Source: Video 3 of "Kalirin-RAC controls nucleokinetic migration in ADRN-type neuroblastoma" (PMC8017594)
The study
The authors use time-lapse imaging, RNAi and inhibitors to examine how cultured human neuroblastoma cells of the adrenergic (ADRN) type migrate, and how the nucleus moves relative to the cell body.

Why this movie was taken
It tests the part played by two cytoskeletal systems. The cells are IMR-32_NM, an ADRN-type line expressing histone H2B fused to a fluorescent protein as a nuclear marker. Top row: colcemid, which depolymerises microtubules. Bottom row: cytochalasin B, which depolymerises actin. In each row the left panel appears to be the transmitted-light view of the cells and the right panel the nuclear fluorescence, in greyscale. There is no untreated panel. For the related tracking experiments, colcemid was washed out and cells recovered for 10 h before imaging; whether this applies here is not stated. The printed clock runs from 00:00 to 08:15, labelled 'min'; with 99 frames and the 5-min interval given for IMR-32 it is probably hours:minutes. Scale bar 50 µm.

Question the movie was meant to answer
How do the cells and their nuclei behave over time under each drug, and do the two treatments differ?

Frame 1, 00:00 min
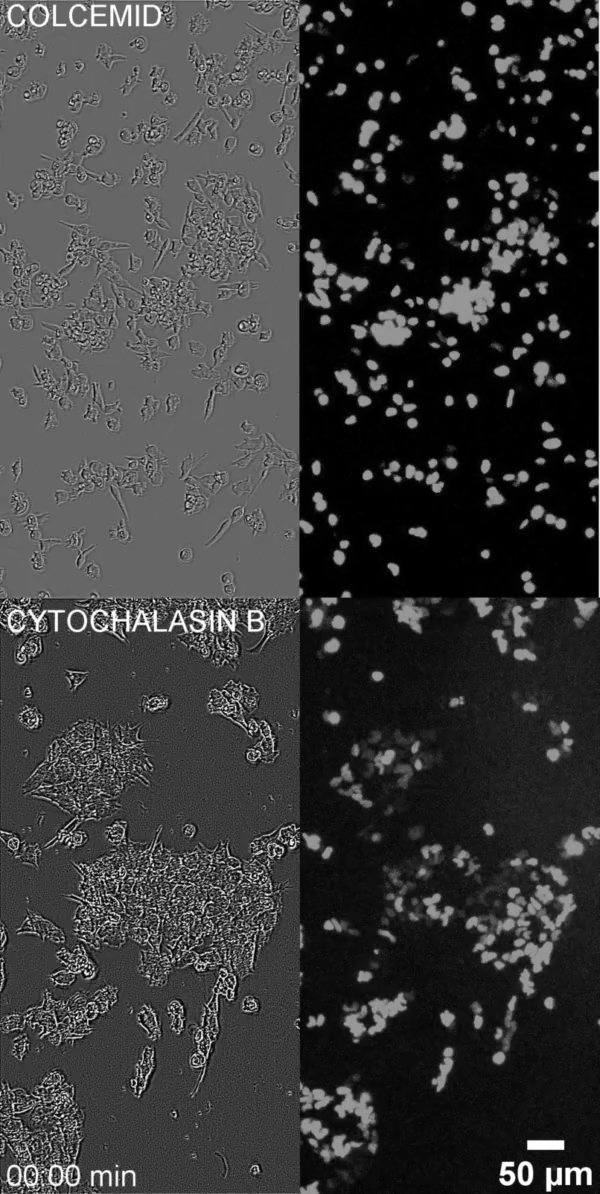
These are human adrenergic-type neuroblastoma cells, relatives of sympathetic neuron precursors, which grow as adhesive clusters with some loose, process-bearing cells. In migrating cells generally, actin polymerisation pushes out the leading edge and actomyosin contracts the body, while microtubules support long processes, polarity and transport. The nucleus, the largest and stiffest cargo, can be pulled by microtubule motors, as in migrating neurons, or squeezed and dragged by actomyosin. Removing each polymer in turn asks which one cell and nuclear movement depend on, with H2B marking the chromatin.

At the start, the colcemid cells are mostly single or in small groups. Many are rounded, yet several still hold long, thin processes, so microtubule loss is either incomplete, recent or partly recovered, or other structures are keeping these processes in place. Their nuclei are mostly compact ovals, a few elongated, and they merge into unresolved masses where cells pile up. The cytochalasin cells sit in larger, cohesive islands with spiky margins, and a few spindle-shaped cells lie outside; actin loss has not yet produced general rounding or collapse. Nuclear brightness varies within the islands, probably through uneven H2B expression or depth.

The two fields already differ in crowding, and without an untreated panel that difference cannot be credited to the drugs. One frame says nothing yet about motility.

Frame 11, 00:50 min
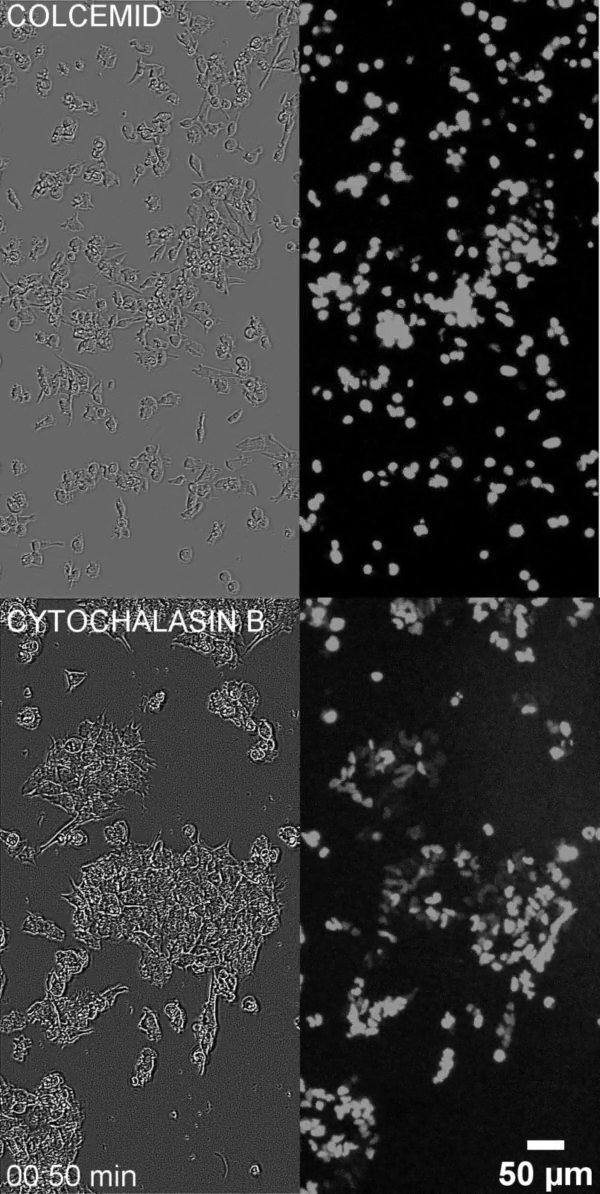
The colcemid cells are still moving and reshaping within 50 minutes. Scattered cells shift relative to their neighbours, and several processes shorten while others appear elsewhere, including the long process of a cell low in the field, which is now much shorter. In the loose upper cluster, nuclei that had merged into masses reassort and become separately visible, so nuclei travel with these mobile bodies. Actomyosin is the likely motor, as it can drive protrusion and contraction without microtubules, although drug washout could also have restored some microtubules. The densest piles stay unresolved.

The cytochalasin cells are slower overall. The large islands keep their outlines, the isolated triangular cell stays put, and many nuclei hold their positions. Movement has not stopped, however: the group at the main island's lower left sends out a tapered arm, and a faint nucleus is drawn out into its tip while the brighter nuclei behind it hardly advance. Edge extension therefore outruns nuclear transport here, which suggests incomplete actin loss or microtubule-supported extension.

The contrast fits a larger role for actin, but the tighter packing of the cytochalasin cells would also restrain them.

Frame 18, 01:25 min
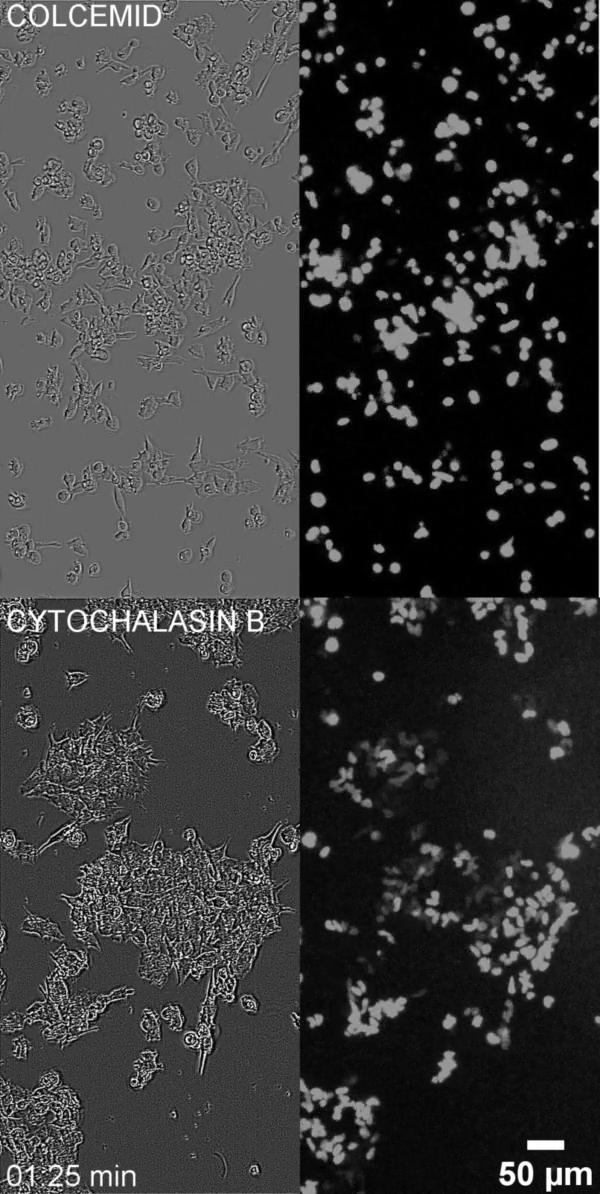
The colcemid cells keep moving and now gather locally. In the loose upper cluster, nuclei that had become separately visible merge again into larger masses, and small groups above it pack more tightly as their cell bodies draw together. The earlier separation was therefore a passing reassortment, not dispersal. Nuclei change neighbours from one time point to the next while many isolated ones move little, so motility is uneven. Actomyosin contraction plus cell-cell adhesion would probably suffice for this clumping. Just after 01:00 a spindle cell with a thin, weakly H2B-positive nucleus meets one dense mass end-on, and from 01:10 to 01:25 that nucleus looks like a tail projecting from the mass. It is probably a whole nucleus squeezed into a very narrow cell rather than loose chromatin.

The cytochalasin cells remain comparatively fixed: the large islands and most of their nuclei hold position. Their margins are still active, however. A spiky extension from the smaller island now reaches a nearby rounded cell, and the spindle-shaped group below the main island keeps its long process. Residual actin or microtubules could support such extensions without efficient body or nuclear transport, but cohesion within the islands remains an alternative reason for the slow movement.

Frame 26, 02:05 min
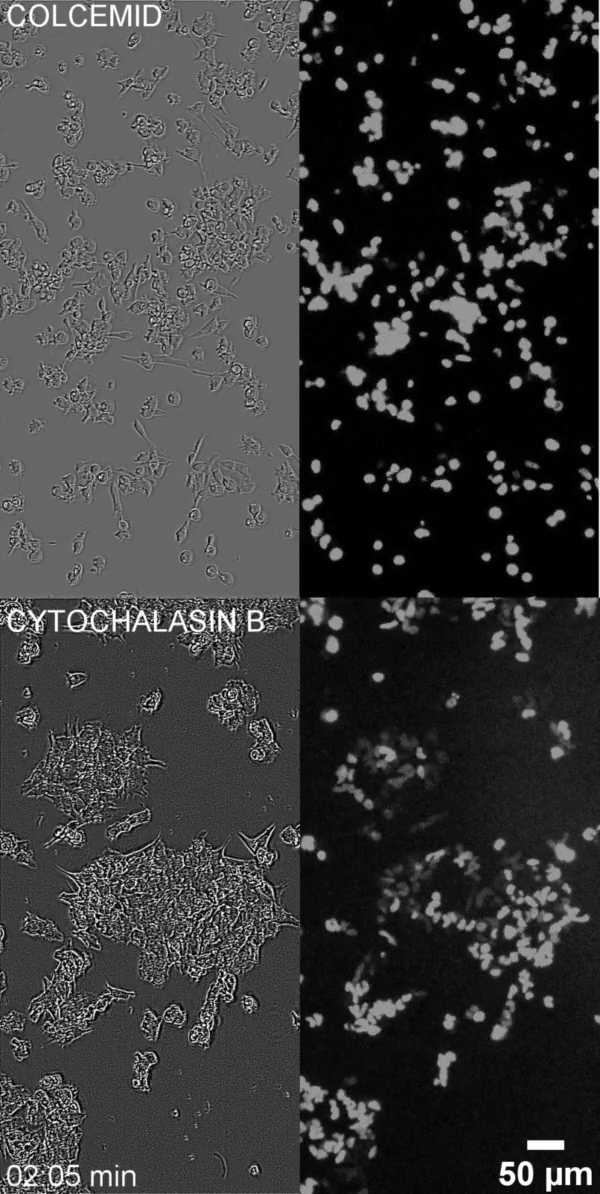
The colcemid cells keep rearranging by repeated loosening and regrouping rather than by steady dispersal. In the left-hand cluster, nuclei that formed one mass separate, then gather again within about 40 minutes, while the upper right cluster opens into smaller groups. The two densest central masses persist throughout. The tail-like nucleus beside one of them shortens by about 01:30 into a compact oval in the bulb of a stalked cell, so a nucleus drawn out thin can regain its shape within minutes. Some cells still hold or form long processes, which argues that residual or recovered microtubules, or actin bundles, remain. Small H2B-positive bodies beside some nuclei could be micronuclei or apoptotic fragments, both plausible after mitotic disruption.

The cytochalasin islands stay in place, but their edges remodel: the extension touching the rounded cell has withdrawn, and the chain of cells hanging from the main island's lower right has lost its long process and become more compact. Between the islands, a cell lengthens, with a faint, elongated nucleus at the same site. Retraction implies some remaining contractility or loss of adhesion, so actin inhibition appears incomplete.

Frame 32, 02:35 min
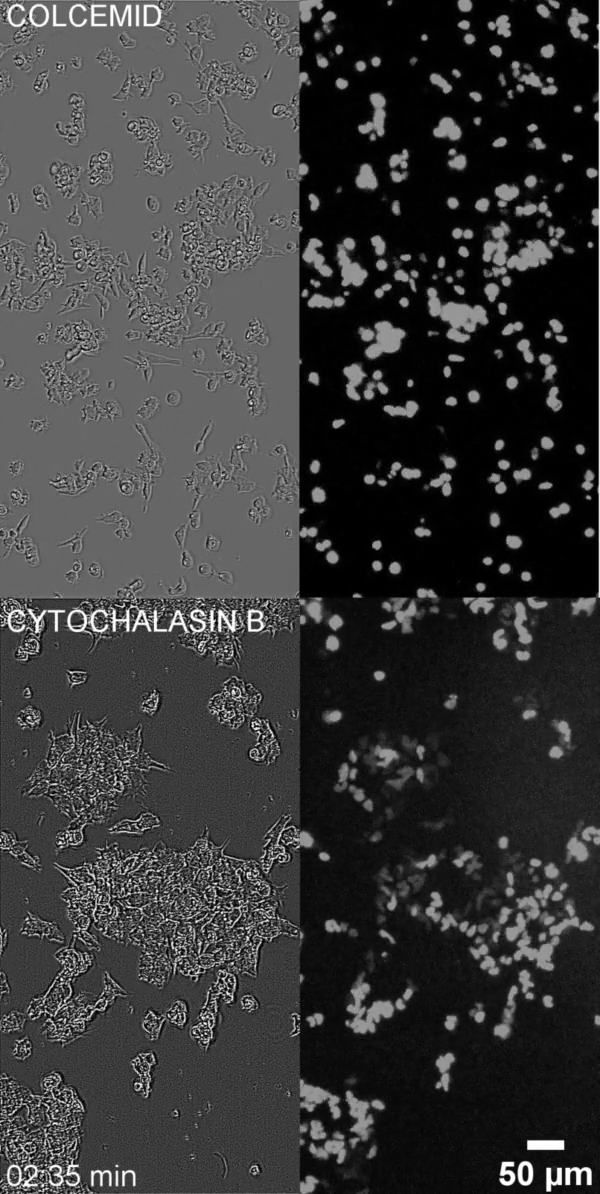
The colcemid cells continue to turn over their clusters, with nuclei moving along inside them. In the upper right cluster, nuclei first spread into a loose, ring-like arrangement, then gather mainly along its lower side within about 20 minutes. The left-hand cluster loosens and ends as separate smaller groups. The two dense central masses persist, though their outlines change. Such reversals look like cells making and breaking contacts through local actomyosin pulling and adhesion rather than one collective, directed migration. Long spindle cells persist low in the field, so whatever supports elongation still works.

The cytochalasin cells mostly hold position, and nuclei in the main island keep nearly the same pattern. The exception is the group at the main island's lower left. The tip of its tapered arm fans out into a triangular cell while the stalk behind it thins, and nuclei that lay in one line become spaced out, the leading pair moving roughly 15 µm with the tip. Cell and nuclei thus advance together over a short distance, probably through residual actin in the spreading tip. The chain below the main island stays compact.

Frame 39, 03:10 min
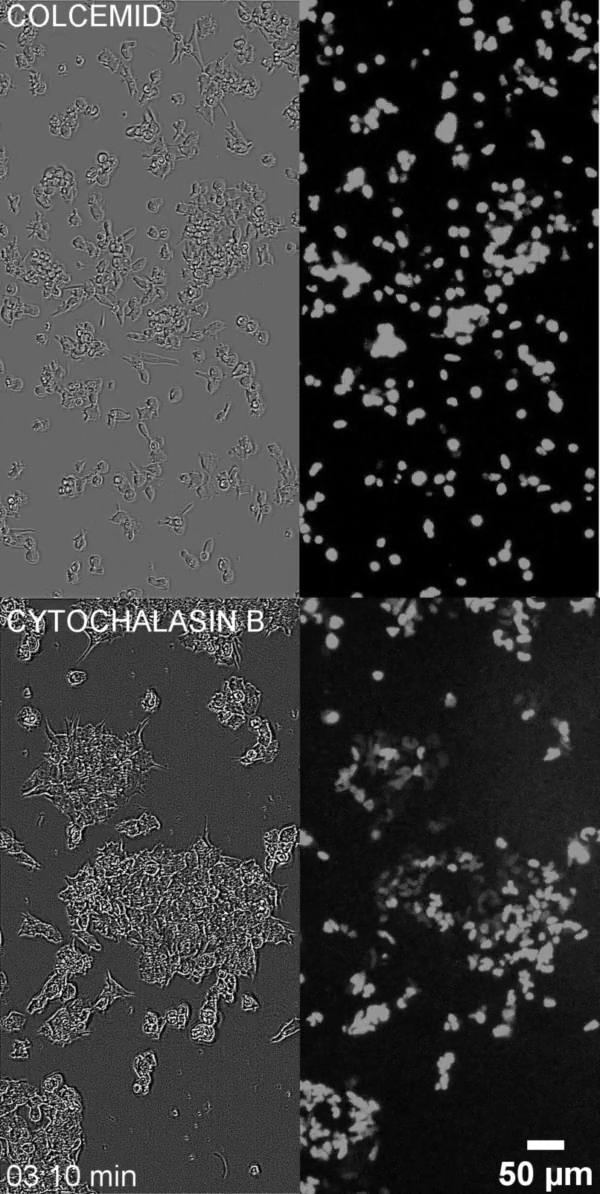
The colcemid cells keep exchanging partners within clusters. Left-hand nuclei that had separated join again into an elongated mass within about 15 minutes and largely stay together, while the upper right cluster opens before many of its nuclei gather in a curved band. The dense left central mass becomes less lobed, consistent with cells pulling inward through actomyosin tension and adhesion. Low in the field, the long spindle cells have mostly shortened, so the persistence I noted at 02:35 was temporary. One spindle cell below the central masses keeps both its shape and its elongated nucleus, showing that elongation alone does not mean travel.

Among the cytochalasin cells, the group at the main island's lower left comes apart at about 02:50. Its upper cells separate from its centre, and the triangular cell at the end of the arm keeps only a thin neck to the rest, with two nuclei beside it. The nuclei sort with the bodies that part but move only short distances. The isolated triangular cell above the smaller island loses its pointed corners by 03:10 without its nucleus moving. The islands themselves do not relocate, and a tapered cell with an elongated nucleus comes into view at the right edge. Weakened adhesion with some remaining tension would explain both the split and the rounding.

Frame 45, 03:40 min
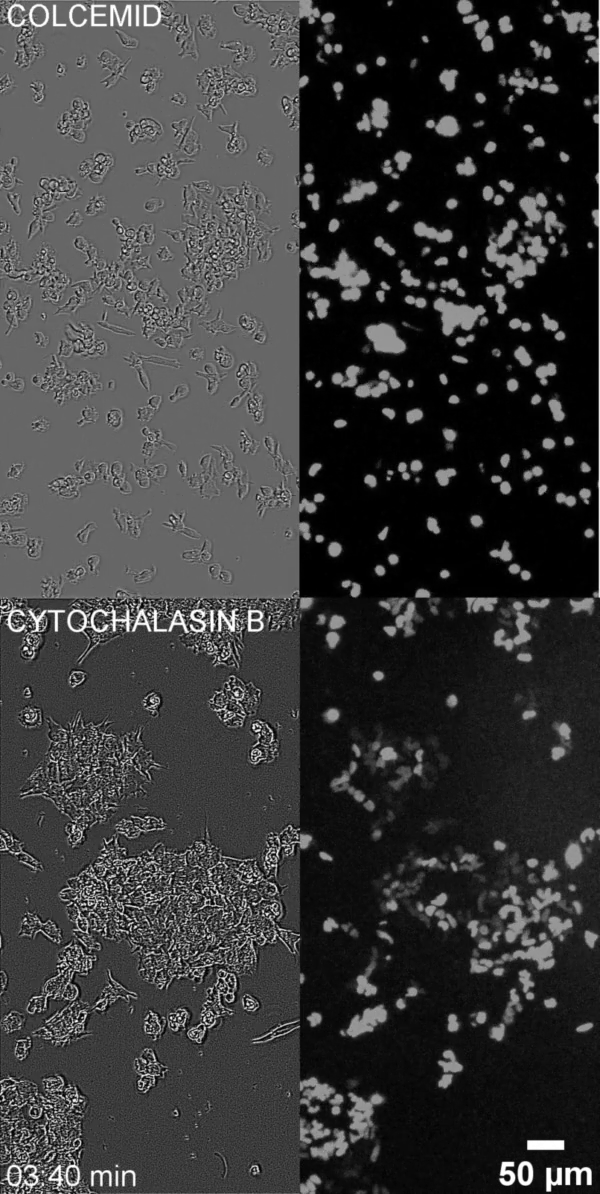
In the colcemid field, one nucleus travels inside a very thin cell. A spindle cell pulls away from the right-hand dense mass toward its neighbour, and its weakly H2B-positive nucleus goes with it, covering roughly 30-40 µm in 30 minutes while being drawn out into a streak about 30 µm long and five times longer than wide. The nucleus seen as a tail at 01:25 was stretched in a similar way. Actomyosin could squeeze or drag a nucleus like this, though residual or recovered microtubules could also pull it. The spindle cell just below keeps its elongated nucleus almost in place. Elsewhere, the upper right curved band closes into a looser ring within minutes, and the left-hand mass opens temporarily, continuing the turnover.

The cytochalasin islands again hold position, with only local nuclear shifts. The tapered cell at the right edge extends further, and its nucleus becomes slimmer but advances only about 10 µm, so the process leads and the nucleus lags. The small group at the bottom broadens and its nuclei rearrange. Edge and nuclear mobility therefore persist, but on a small scale.

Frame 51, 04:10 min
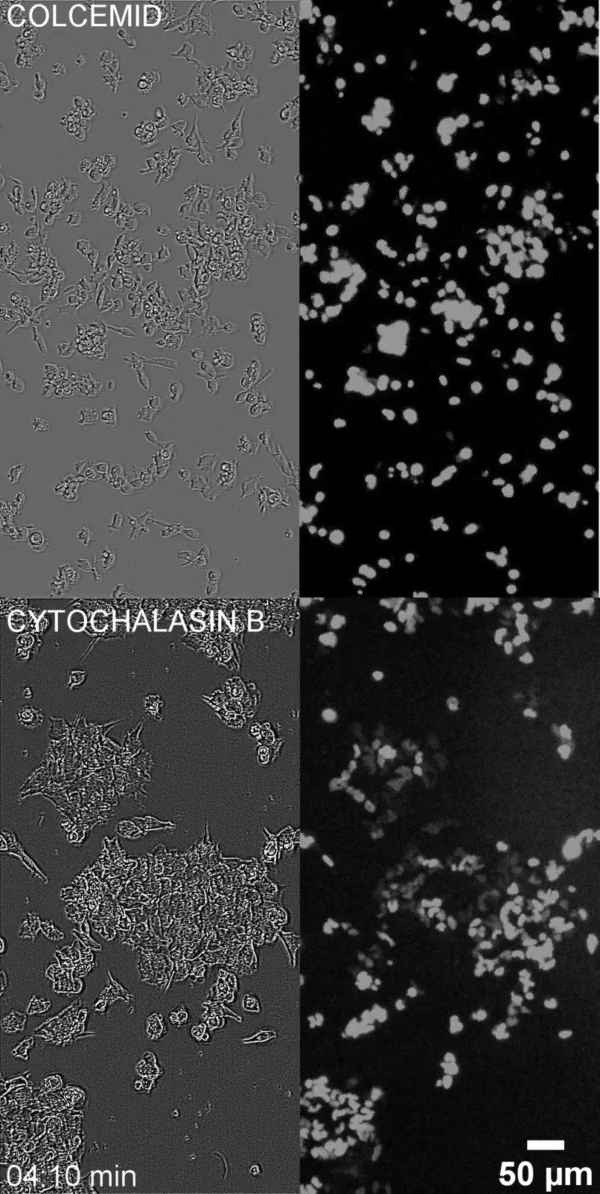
The colcemid cells keep pulling one another into and out of clusters, and their nuclei move with them. Below the dense left central mass, a loose row of nuclei gathers into one compact clump within about 30 minutes, while the left-hand mass opens into a curved band with separate nuclei. The dense mass itself changes outline every few minutes but persists, as expected if actomyosin tension acts within adhesive groups. The thin travelling nucleus reverses: within 15 minutes it shortens from a streak into a compact oval, and by 04:10 it has moved about 20 µm back toward the mass it left, into the wider end of its spindle cell. A nucleus can therefore be stretched, carried, and returned under colcemid, probably by actomyosin pulling first at one end and then at the other. The nearby spindle cell still keeps its elongated nucleus in place.

The cytochalasin islands again hold position, but the tapered cell from the right edge shortens into a spindle lying fully in view, and its nucleus follows the process, moving nearly 30 µm, mostly after 03:55. Extension followed by a nuclear advance resembles stepwise migration, so some cells still travel, probably using residual actin, perhaps with microtubules.

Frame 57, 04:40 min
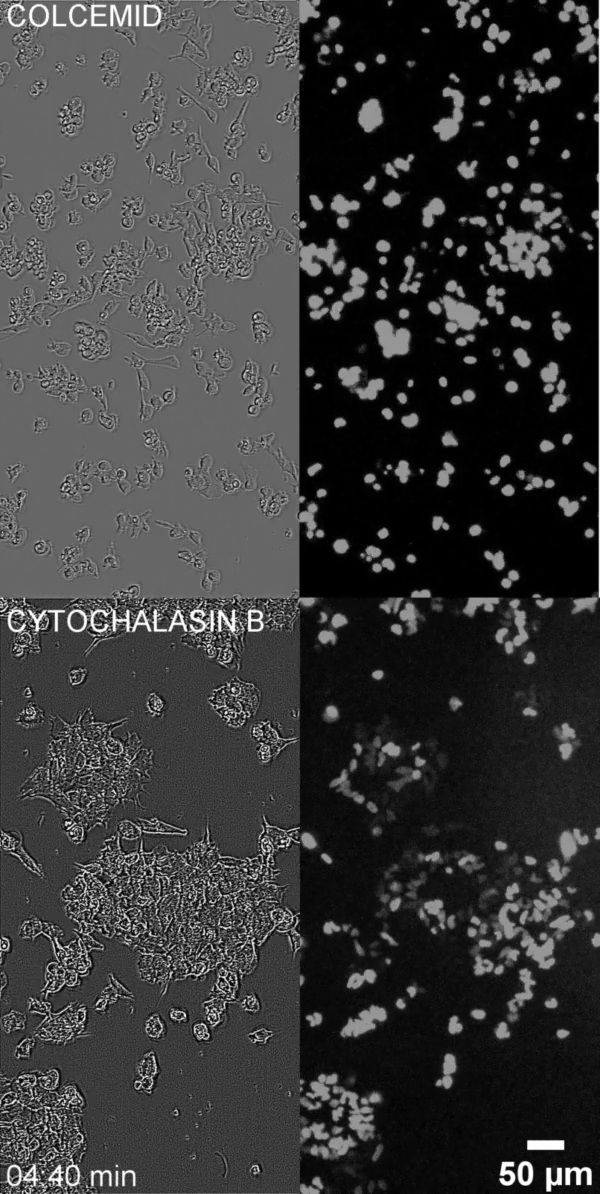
The colcemid cells continue to regroup without dispersing, and nuclei follow the changing contacts. The curved band in the left-hand mass breaks into several smaller groups, while nuclei in the upper right ring draw into a tighter, partly merged patch. Even the dense left central mass is being reshaped: it becomes lobed, then notched, as expected if its cells pull on one another through actomyosin and adhesion. Between the dense masses, the spindle cell that had left the right-hand one carries its now compact nucleus a further 25 µm or so back toward it, trailing a long thin process behind. Below, another cell gains a long, thin process while its nucleus and the elongated nucleus nearby barely move. Extension and nuclear advance are therefore separable, whether actin bundles or residual or recovered microtubules support the processes.

The cytochalasin islands again stay in place. Between the islands, the tapered cell of a pair lengthens by roughly 15 µm, and its faint nuclear signal is drawn out the same way. The small spindle low on the right shortens, and its nucleus slips forward, then back, for almost no net gain. The stepwise travel I suggested at 04:10 thus does not continue here. Edges remain active, but produce little net transport; cohesion still confounds attributing this to actin loss alone.

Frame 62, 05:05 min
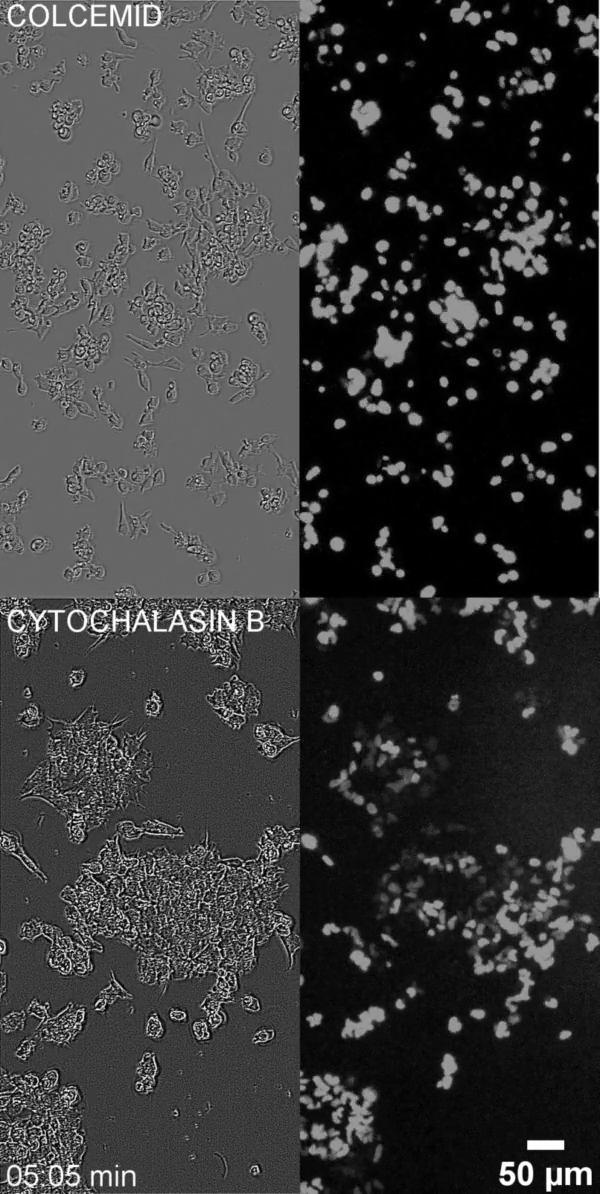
The colcemid cells go on trading neighbours, and their nuclei keep following. Nuclei on the left draw into a hook-shaped band within about 15 minutes, and the band has partly broken up by the end, while the upper right patch spreads into branched arms. The dense left central mass rounds up, squares off, then becomes lobed again, which fits fluctuating actomyosin tension within adhesive cells. The long process I noted just below it has largely withdrawn, but others now reach out from the upper clusters, so extension remains possible but brief. One small H2B body looks ring-shaped and barely moves. It could be a misshapen nucleus after mitotic disruption, or condensing chromatin in a dying cell.

The cytochalasin islands stay in place, but the group at the main island's lower left draws in its lower part, and nuclei there shift toward the rest of the group by perhaps 30 µm. Nuclear transport is therefore not abolished. Residual contractility or cell-cell tension with lost adhesion could drive this local compaction.

